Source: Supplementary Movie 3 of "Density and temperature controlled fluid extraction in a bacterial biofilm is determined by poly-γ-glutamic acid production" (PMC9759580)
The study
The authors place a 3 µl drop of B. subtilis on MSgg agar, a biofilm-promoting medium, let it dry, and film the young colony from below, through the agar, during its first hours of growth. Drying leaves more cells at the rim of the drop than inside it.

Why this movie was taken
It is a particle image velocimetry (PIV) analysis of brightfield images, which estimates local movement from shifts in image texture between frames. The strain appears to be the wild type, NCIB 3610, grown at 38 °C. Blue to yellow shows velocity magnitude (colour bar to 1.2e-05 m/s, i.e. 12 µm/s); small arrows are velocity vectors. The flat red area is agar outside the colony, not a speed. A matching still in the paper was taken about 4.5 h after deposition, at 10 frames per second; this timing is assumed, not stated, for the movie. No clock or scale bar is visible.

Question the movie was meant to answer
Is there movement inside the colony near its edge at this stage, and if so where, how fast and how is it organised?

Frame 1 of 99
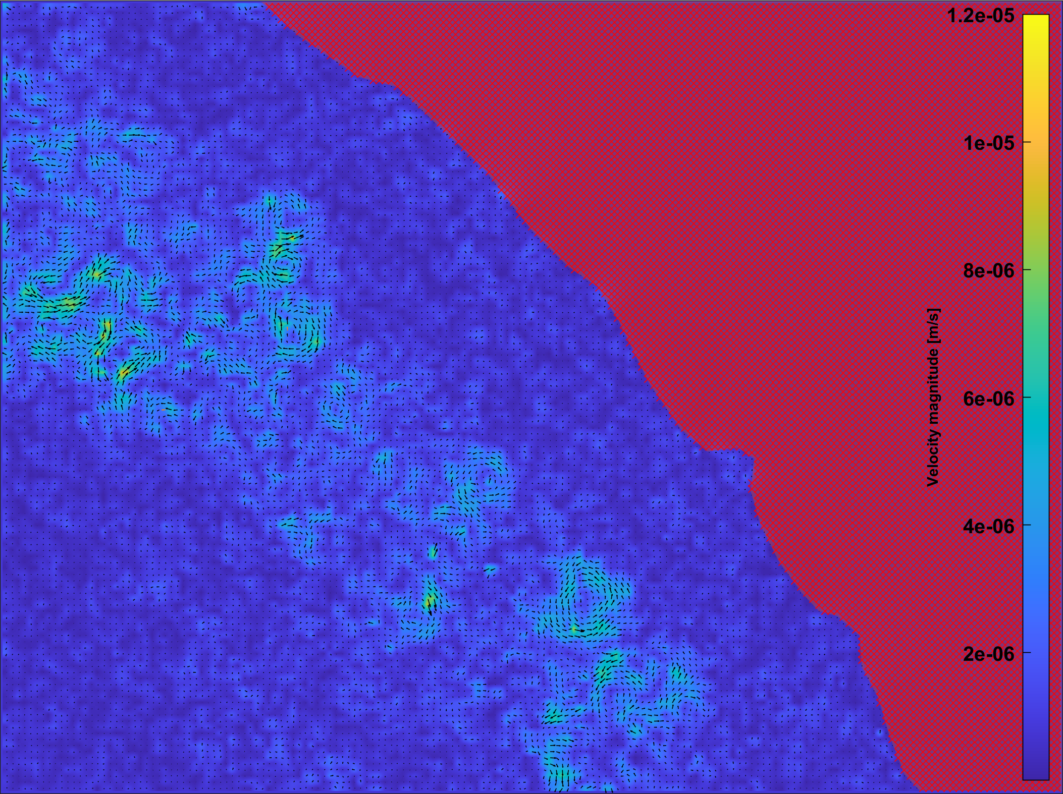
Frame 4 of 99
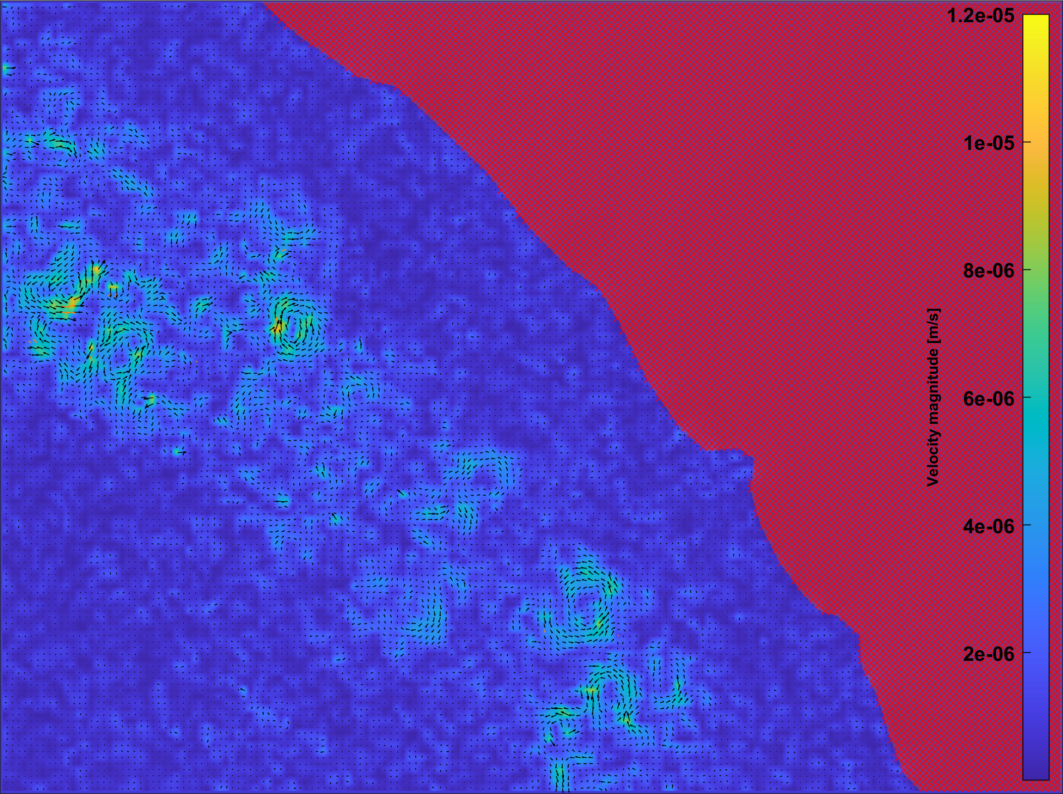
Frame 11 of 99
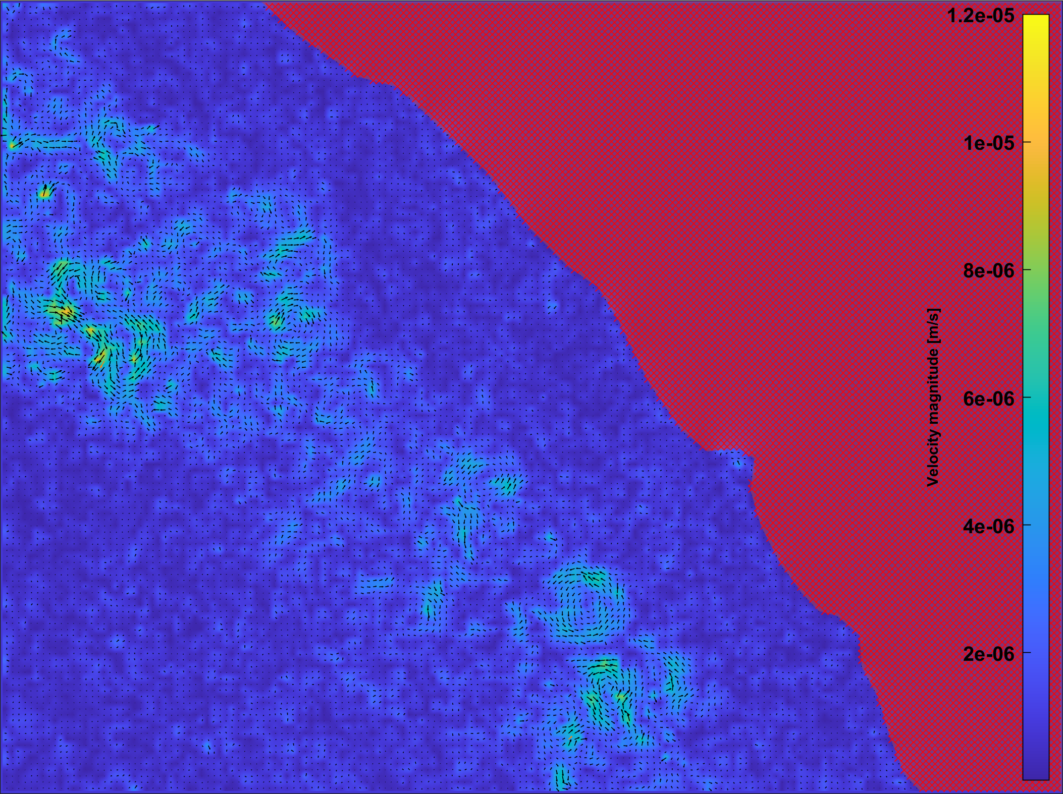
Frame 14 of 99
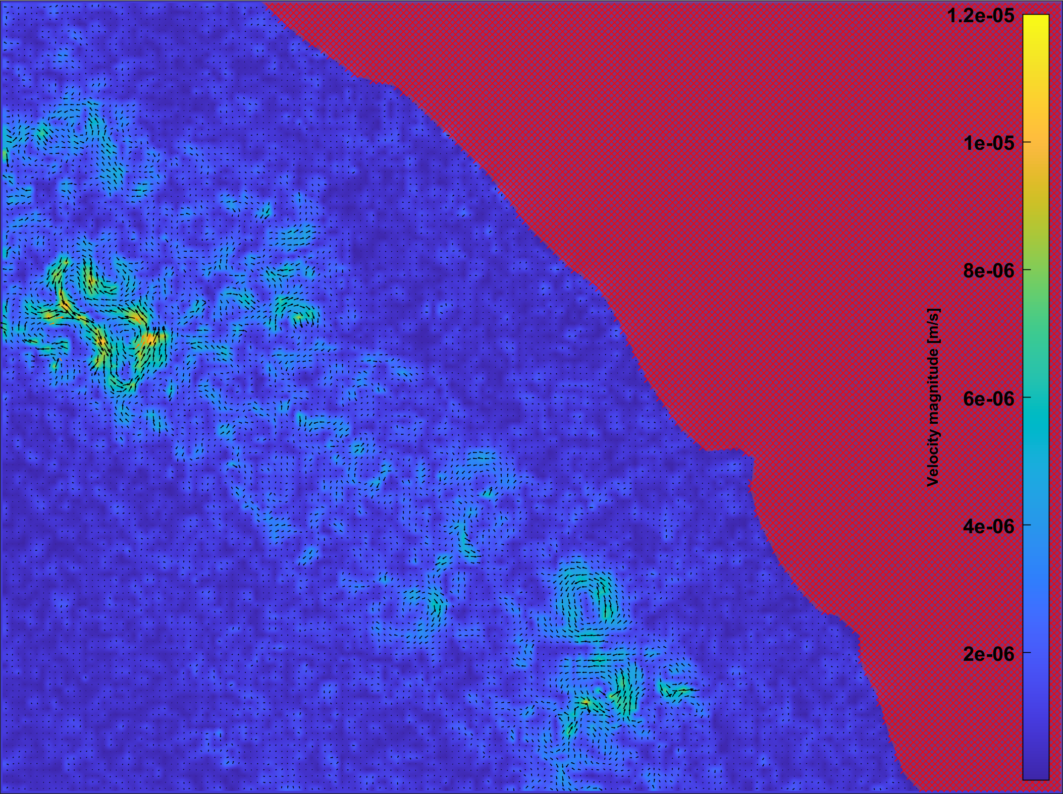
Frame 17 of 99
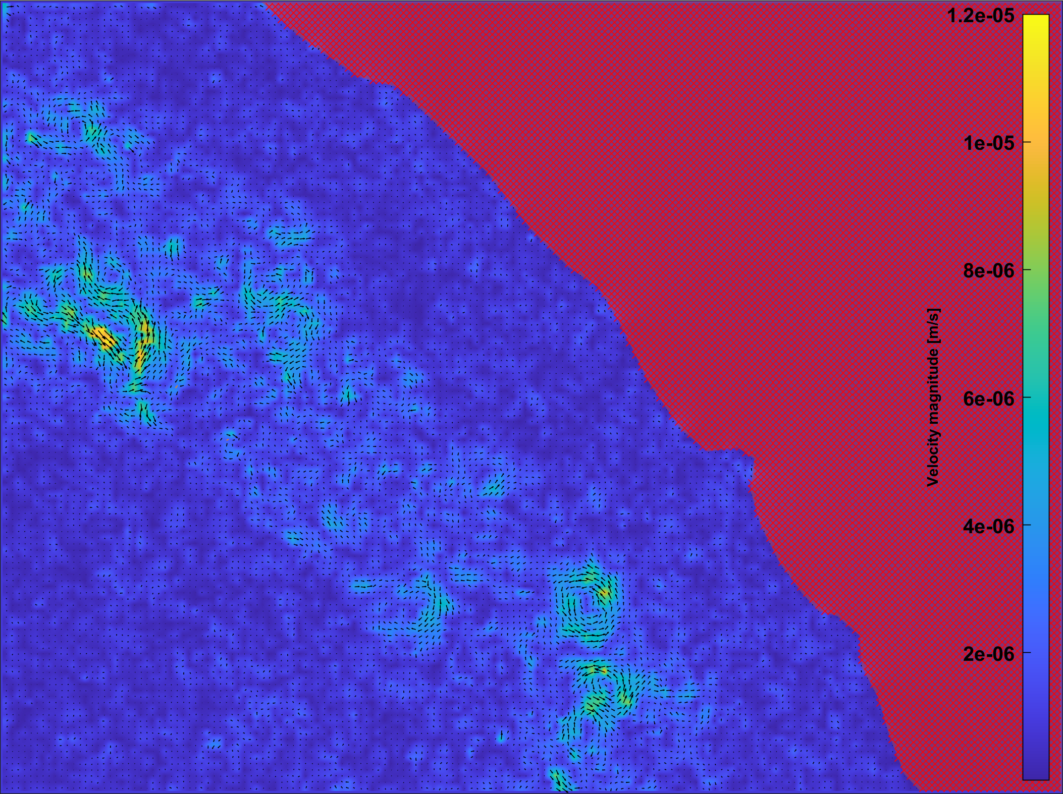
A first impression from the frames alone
One near-margin site keeps a single sense of rotation while its ring shrinks, opens and re-forms. Seen: the broad ring of early frames loses its outline by about frame 45, later reappears as a small loop, and ends as a weak core at the same place. The notes read the same sense throughout. Established: dense swimming B. subtilis usually shows transient vortices, and confinement in wells or chambers stabilises them. Inference: this open colony may contain natural confinement, such as a shallow pocket or an immobile wall of cells. Slow flow could also simply persist for this long, since 10 s (assumed frame rate) is only a few times the rotation memory of about 3.5 s given in the summary.

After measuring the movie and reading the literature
A shrinking bacterial vortex never reverses during filming
In one film of one young Bacillus subtilis colony, one swirl of swimming cells near the edge shrank but kept turning the same way in all 99 frames; that is only about half a turn, and many other spots in the same slow band also kept one direction, so it does not show that the spot is walled in.

The tests that would decide the cause, a film of minutes and an image of fluid height or walls, cannot be run on these files. What follows concerns one vortex in one film.

A young wild-type B. subtilis colony has a fluid band just inside its rim where cells swim collectively. The first reader said that one swirl there keeps a single sense of rotation while its ring shrinks, opens and re-forms. That is right for the moving core. In Movie 4, the vorticity map of the same field, it is positive in 99 of 99 frames, never below 0.41 /s against a static scatter of 0.028 /s. Arrow direction read from the speed movie is counter-clockwise in 99 of 99, and this readout gives the opposite sense at three negative patches (27, 29 and 31 of 33 frames). The strongly rotating area halves and ring radius falls from about 12 to 8.5 um. But the peak shifts 11 um in frames 41-49, and vorticity at the original fixed point fades to about zero from frame 66.

The suggested natural pocket or wall is not supported. The vortex sweeps only about half a turn, whatever the frame rate, so not reversing says little. The site also has company: about 41 patches, of both signs, keep one sign and 8.2% of the active area never changes. Band memory is about 40 frames. Seven surrogate films with that memory average 7.1% single-sign area and 0.4-0.7 strong full-length vortices each. Against this, surrogates with a plain exponential memory give only 3.2% and 0-0.14, and this is the only strong full-length vortex. So it is the most persistent here, chosen after looking, and the band may hold some slow fixed component. Direct evidence for that is about 2.3 SD and weak (0.11) in the part that holds this site.

PIV smoothing is unlikely: noise in the still region is anticorrelated between successive frames.

It did not repeat in 0 of 2 other colonies: epsA-O forgets in 7-8 frames and wild-type Movie 2 in 3-4 by my poorer PIV. Slowness is therefore not a general wild-type property, and stage, depth and frame rate are unmatched.

The paper reports vortices, vorticity and speeds, not lifetimes in the passages read. Single-sense vortices under imposed walls are known (PMC11929451), as is seconds-long memory lengthened by mucin (PMC10503537). What is left is a single short example in an open colony.

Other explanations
1. A local pocket or immobile wall pins this vortex (about 10%). For: only full-length component at 0.35-0.4 /s. Against: core moves 11 um and shrinks; many neighbours keep their sign; height and walls not imaged.
2. A fixed pattern imposed on the whole band, with no special site (about 20%, can coexist with the best reading). For: autocorrelation plateau 0.2-0.27; first-third against last-third maps correlate at 0.32; exponential surrogates fall short. Against: shifted-map null SD 0.14 and maximum 0.43, so about 2.3 SD; in the lower-right part that holds this site the correlation is only 0.11, autocorrelation 0.07 at 60 frames.
3. Two successive same-sense vortices rather than one (about 15%). For: peak jump within a double core at frames 41-49. Against: vorticity component unbroken at 0.4 /s.
4. PIV or display artefact (under 5%). Static-region lag-1 autocorrelation is -0.36 / -0.28, as for successive pairs sharing a frame, unlike temporal averaging; still interior has no signed vortices; two readouts agree (not fully independent, since both come from the authors' vectors).

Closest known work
Nearest opened: PMC11929451 (passages): swimming bacteria in cylindrical wells; small wells give persistent single-sense vortices, larger ones periodic reversals, then turbulence; typical vortex 40-50 um. Same: a single-sense vortex of a few tens of um. Differs: engineered walls. Left as new: only one description of such a vortex, over half a turn, in an open colony's fluid rim.
PMC10503537 (opened at passages): bacterial collective motion in mucus; correlation time about 3 s in plain medium, increased with mucin. Same: memory of seconds, polymer can lengthen it. Differs: faster flow (about 43 um/s), no colony.
PMC5884953 (opened at passages): NCIB 3610 vortex-like movement before pellicles; no lifetime or sign persistence in the passages read.
Not opened, abstracts only: PMC6203773 (vortex lattice held by pillars) and PMC8112864 (wells separate swarmers from planktonic cells).

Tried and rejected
First colour decoding run gave no printed output, apparently a timeout; redone with a lookup table. First component listing crashed on an index; redone. Full-length components in the epsA-O map were percolated across the active zone (box 600-910 by 20-774 px), so not counted. Global handedness bias rejected: 50.6% of active pixels positive. Fixed-point vorticity fades, so the moving peak was tracked; a tracker that follows the maximum favours persistence, but the connected-component test does not use it. Movie 2 PIV is coarse with correlation quality about 0.4, so its 3-4 frame memory is a lower bound. Exponential surrogates went partly against my reading and are reported.

